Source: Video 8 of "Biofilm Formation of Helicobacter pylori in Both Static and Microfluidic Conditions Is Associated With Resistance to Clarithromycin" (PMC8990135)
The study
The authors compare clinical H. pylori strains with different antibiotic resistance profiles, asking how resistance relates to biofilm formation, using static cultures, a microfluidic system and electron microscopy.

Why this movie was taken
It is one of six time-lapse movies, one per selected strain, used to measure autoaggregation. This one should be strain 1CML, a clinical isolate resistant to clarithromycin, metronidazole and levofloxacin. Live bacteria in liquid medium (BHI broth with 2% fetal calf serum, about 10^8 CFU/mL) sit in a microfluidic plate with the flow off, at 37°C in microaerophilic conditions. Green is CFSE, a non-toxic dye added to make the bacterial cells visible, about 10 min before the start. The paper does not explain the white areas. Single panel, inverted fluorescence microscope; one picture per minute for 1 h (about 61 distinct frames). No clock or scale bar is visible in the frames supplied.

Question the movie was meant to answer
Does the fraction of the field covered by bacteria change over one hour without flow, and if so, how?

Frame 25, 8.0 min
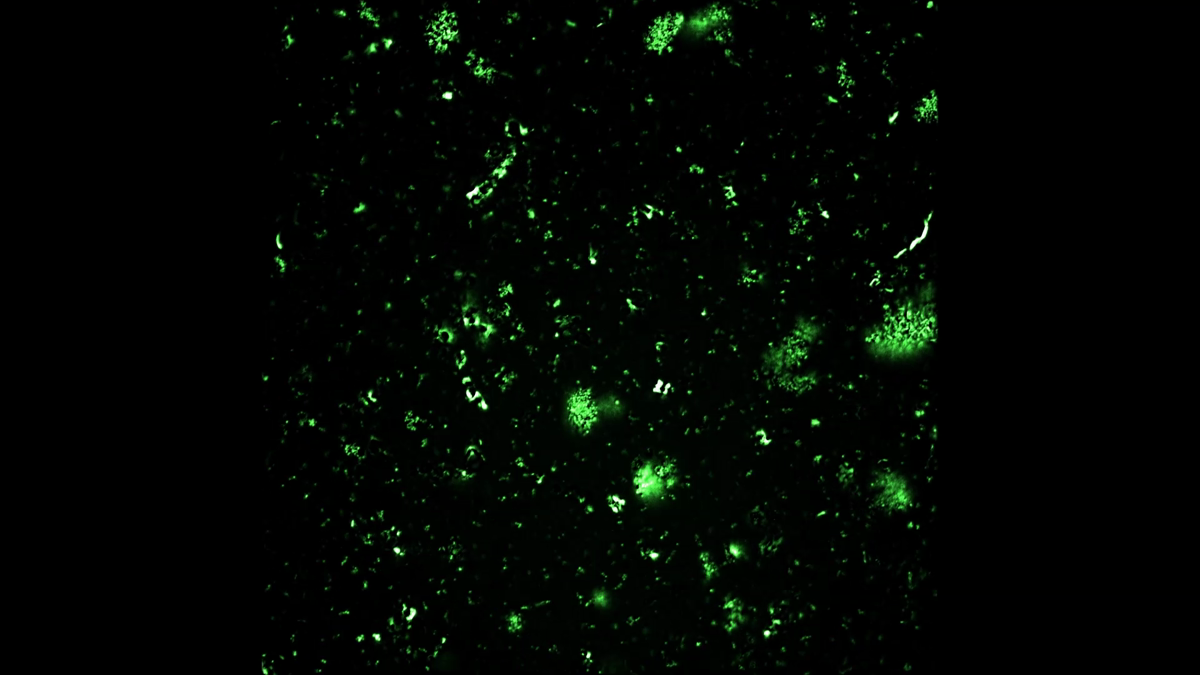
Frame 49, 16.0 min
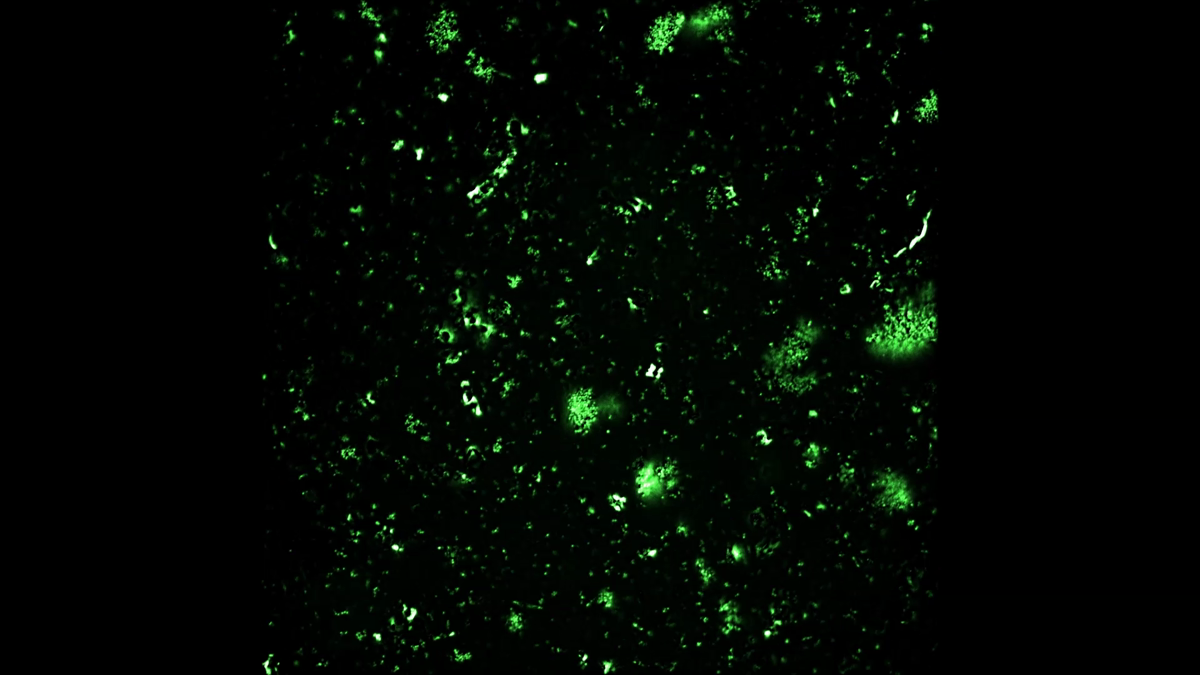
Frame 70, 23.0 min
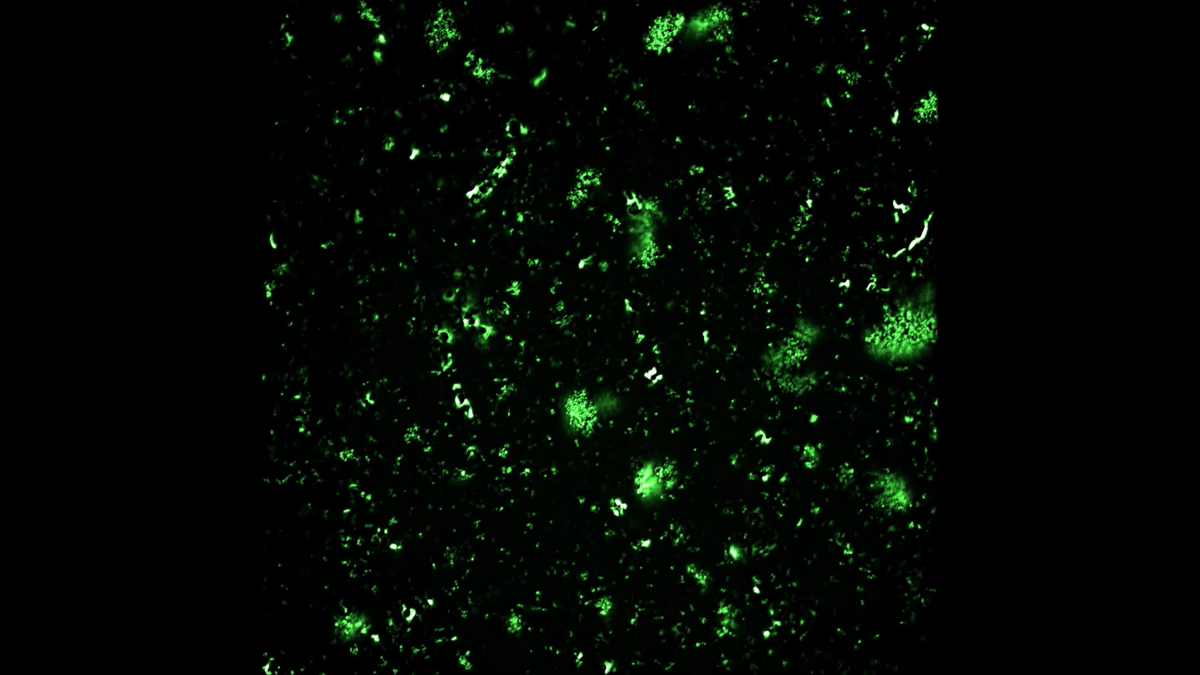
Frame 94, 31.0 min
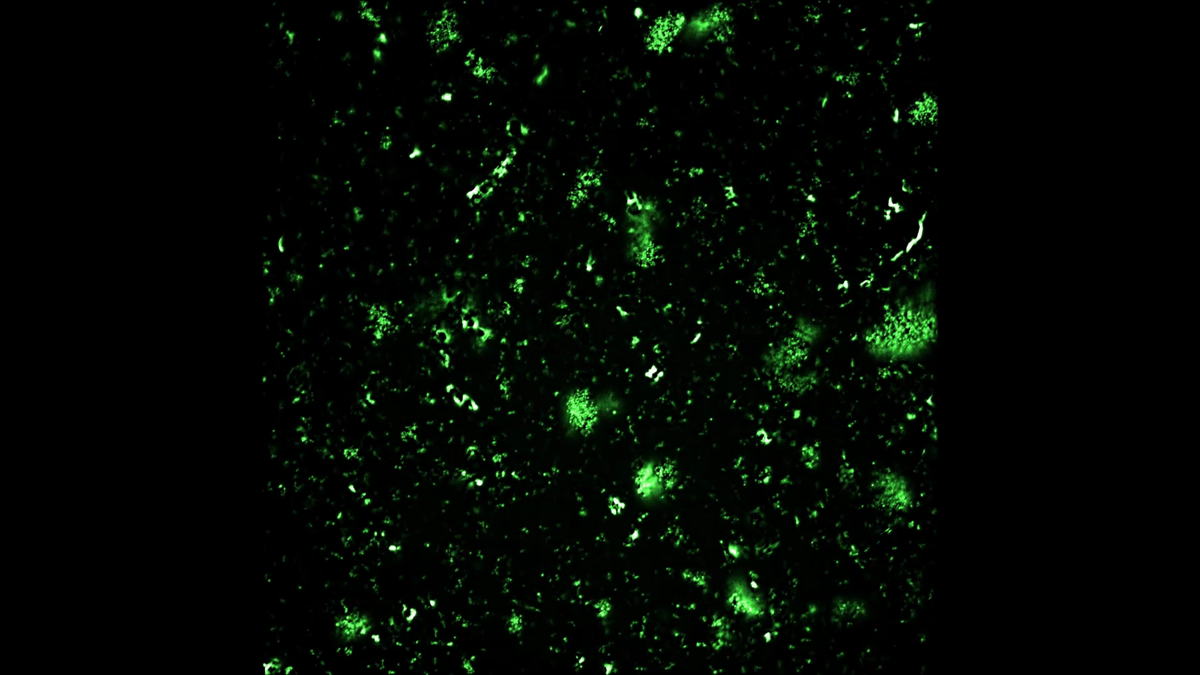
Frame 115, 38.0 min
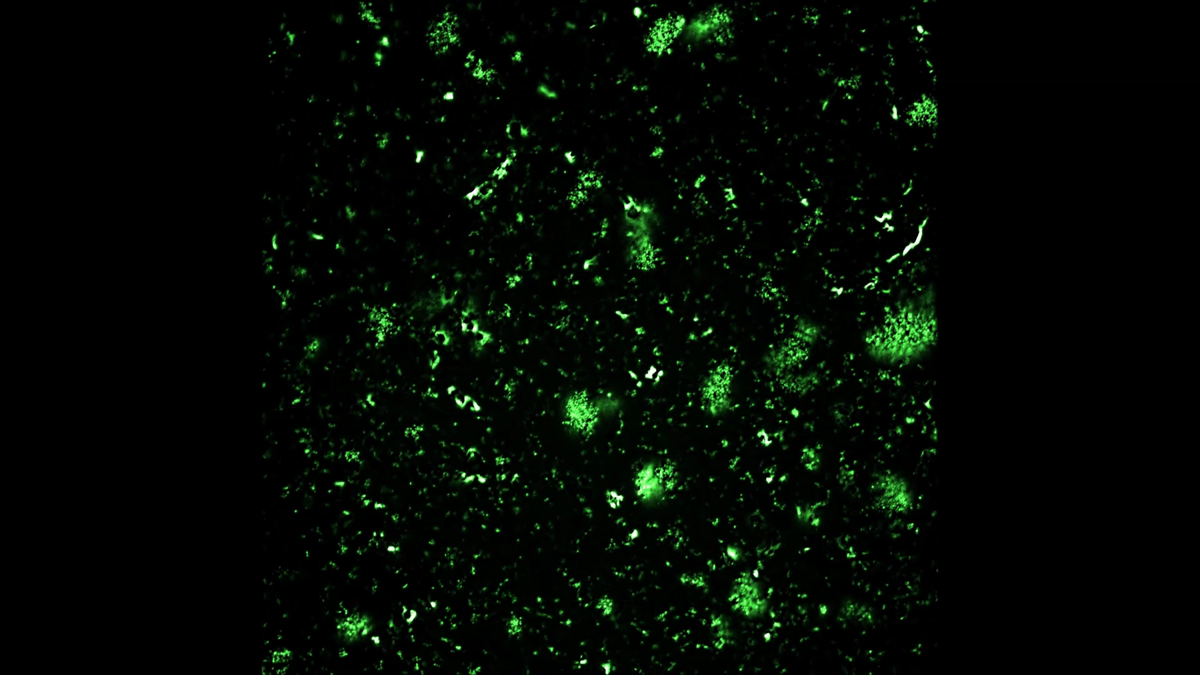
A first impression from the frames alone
Sharp dark bodies show up against the glow of two descending aggregates, so unstained material may arrive with them or lie under them. Seen: at 6.7 min several dark, well-edged spots stand out in the broad glow, and dark gaps and a ring of granules are still present at one margin of the clump at 8 min. At 36 min a second, still blurred aggregate also shows small, roundish dark spots, although no bright bacteria were visible there just before. The notes mention unstained centres elsewhere but not these. Established: with an objective below the sample, a non-fluorescent object in the focal plane can be silhouetted by out-of-focus light from above. Inference: unstained bacteria, coccoid forms, debris or matrix bodies lie under the aggregate or serve as its core. Coverage by CFSE signal would miss them. Background subtraction or haze-removal processing could also make dark spots.

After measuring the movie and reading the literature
Falling bacterial clumps backlight dark bodies near floor
As glowing clumps of Helicobacter pylori sink to the chamber floor, their blurred light briefly shows seven small dark bodies, and at least three of the seven places were already dark minutes before the clump came, so those three were probably not carried in by it.

No phase contrast, counterstain or raw data exist for this movie, so the identity of the dark spots cannot be tested. Their presence can.

In this one-hour recording, green-stained clumps of H. pylori sink and settle on the chamber floor. Just before coming into focus, each is a broad glow. In 3 of 8 listed glows, sharp dark bodies stand out: three at 6 min, two at 36 min and, beyond the finding, two at 17 min. All seven fall to at most 0.085 of the local haze. Beside 21 bright control cells the darkest point is 0.21-0.95 of the haze. Four of the 21 are below 0.3, at two sites next to very bright cells, so image processing or gaps can make deep dips, though none as deep.

Did the bodies come with the clump or lie there already? Compared with random places close by, 3 of 7 positions were clearly dark in the five pictures before landing: one at 6 min and both at 36 min. One is mixed. Three do not pass, and one of these (A3) was not dark at all. A different tracker gave only the 89th and 95th percentiles for the 36-min pair. So "lie under them" is supported for three bodies; "arrive with them" remains open for others. None was seen descending. One body stays as an open hole in its settled clump until the end, which would fit a core, a body under the clump, or a gap ringed by cells; the 36-min pair is covered.

The bodies are mostly 7-11 by 5.5-8 pixels, larger than a typical stained object at 5.5 by 3.3, and there is no scale bar. The plates contained 10% horse blood, and H. pylori can attach to red cells, so carried-over blood material is conceivable. Other debris, matrix, bubbles or unstained bacteria are equally untested.

Of five other movies, Video 7 shows one similar body in haze, but its place was not significantly dark beforehand (88.5th percentile). Video 10 is ambiguous, Video 9 shows gaps in mats, and Videos 5 and 6 had too few glows to count as absence.

The paper plots coverage only; in the passages, Figures 5 and 6 and the supplement I found no mention of such bodies. Seeing unlabelled objects as shadows is known. What remains is a modest caution: in this strain's movie, green coverage may miss some material on the floor. Phase contrast at the same positions would decide.

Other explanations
1. Sharpening or haze-removal undershoot (about 0.15). For: clipped black level; 4 of 21 control cells reach 0.21-0.27. Against: 7 of 7 bodies are deeper than 21 of 21 controls; a grey-172 cell beside B2 has surroundings near haze level. Processing may deepen a modest dip to zero. 
2. Compression blocks (below 0.03). Against: round outlines with rims, three places dark over several pictures. 
3. Bodies arrive with the clump or form its core (about 0.1 for A1, B1, B2; about 0.3 for A3, C1, which were not significantly dark beforehand). For: C1 stays in the settled clump. Against: none of the seven was seen descending. 
4. Gaps between cells (about 0.3 for A2 and C1, which are ringed by cells; about 0.1 for the rest). Against: haze should fill an empty gap; but dips between very bright cells do occur. 
5. After-image of background subtraction (below 0.05). Against, for B1 and B2 only: values before landing stay about 0-9 apart from one 16 at B2; no other site was judged on this.

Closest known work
Nearest: PMC8795241 (opened by passages), negative contrast imaging, where unlabelled cells appear as dark shadows in fluorescent medium. Same: unlabelled objects seen as shadows. Differs: confocal, added dye, spheroids. What is left as new is only the instance: brief backlighting by sinking H. pylori clumps, with 3 of 7 places dark beforehand. PMC3503993 (opened by passages): H. pylori attach to human red cells in deliberate mixtures; makes a red-cell identity conceivable, does not test it. PMC11513322 (opened by passages): same group, CFSE autoaggregation, no dark bodies in the passages. PMC10383686 (abstract only): gravity and E. coli adhesion in microchannels. Five searches found no report of this in H. pylori.

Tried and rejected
My first version said at least four of seven bodies were there beforehand; the matched control leaves three, and A1 had no control until then. The Video 7 case was first called clear; its place before landing does not pass. Two whole-field detectors gave no output, probably for run time, and were replaced. A persistent-dark-site map was dominated by gaps inside clumps, though it also found a dark hole under an arch of cells at (515,129). Most hits in Videos 9 and 10 are gaps and were not counted. Landing preference was not tested: three events are too few.

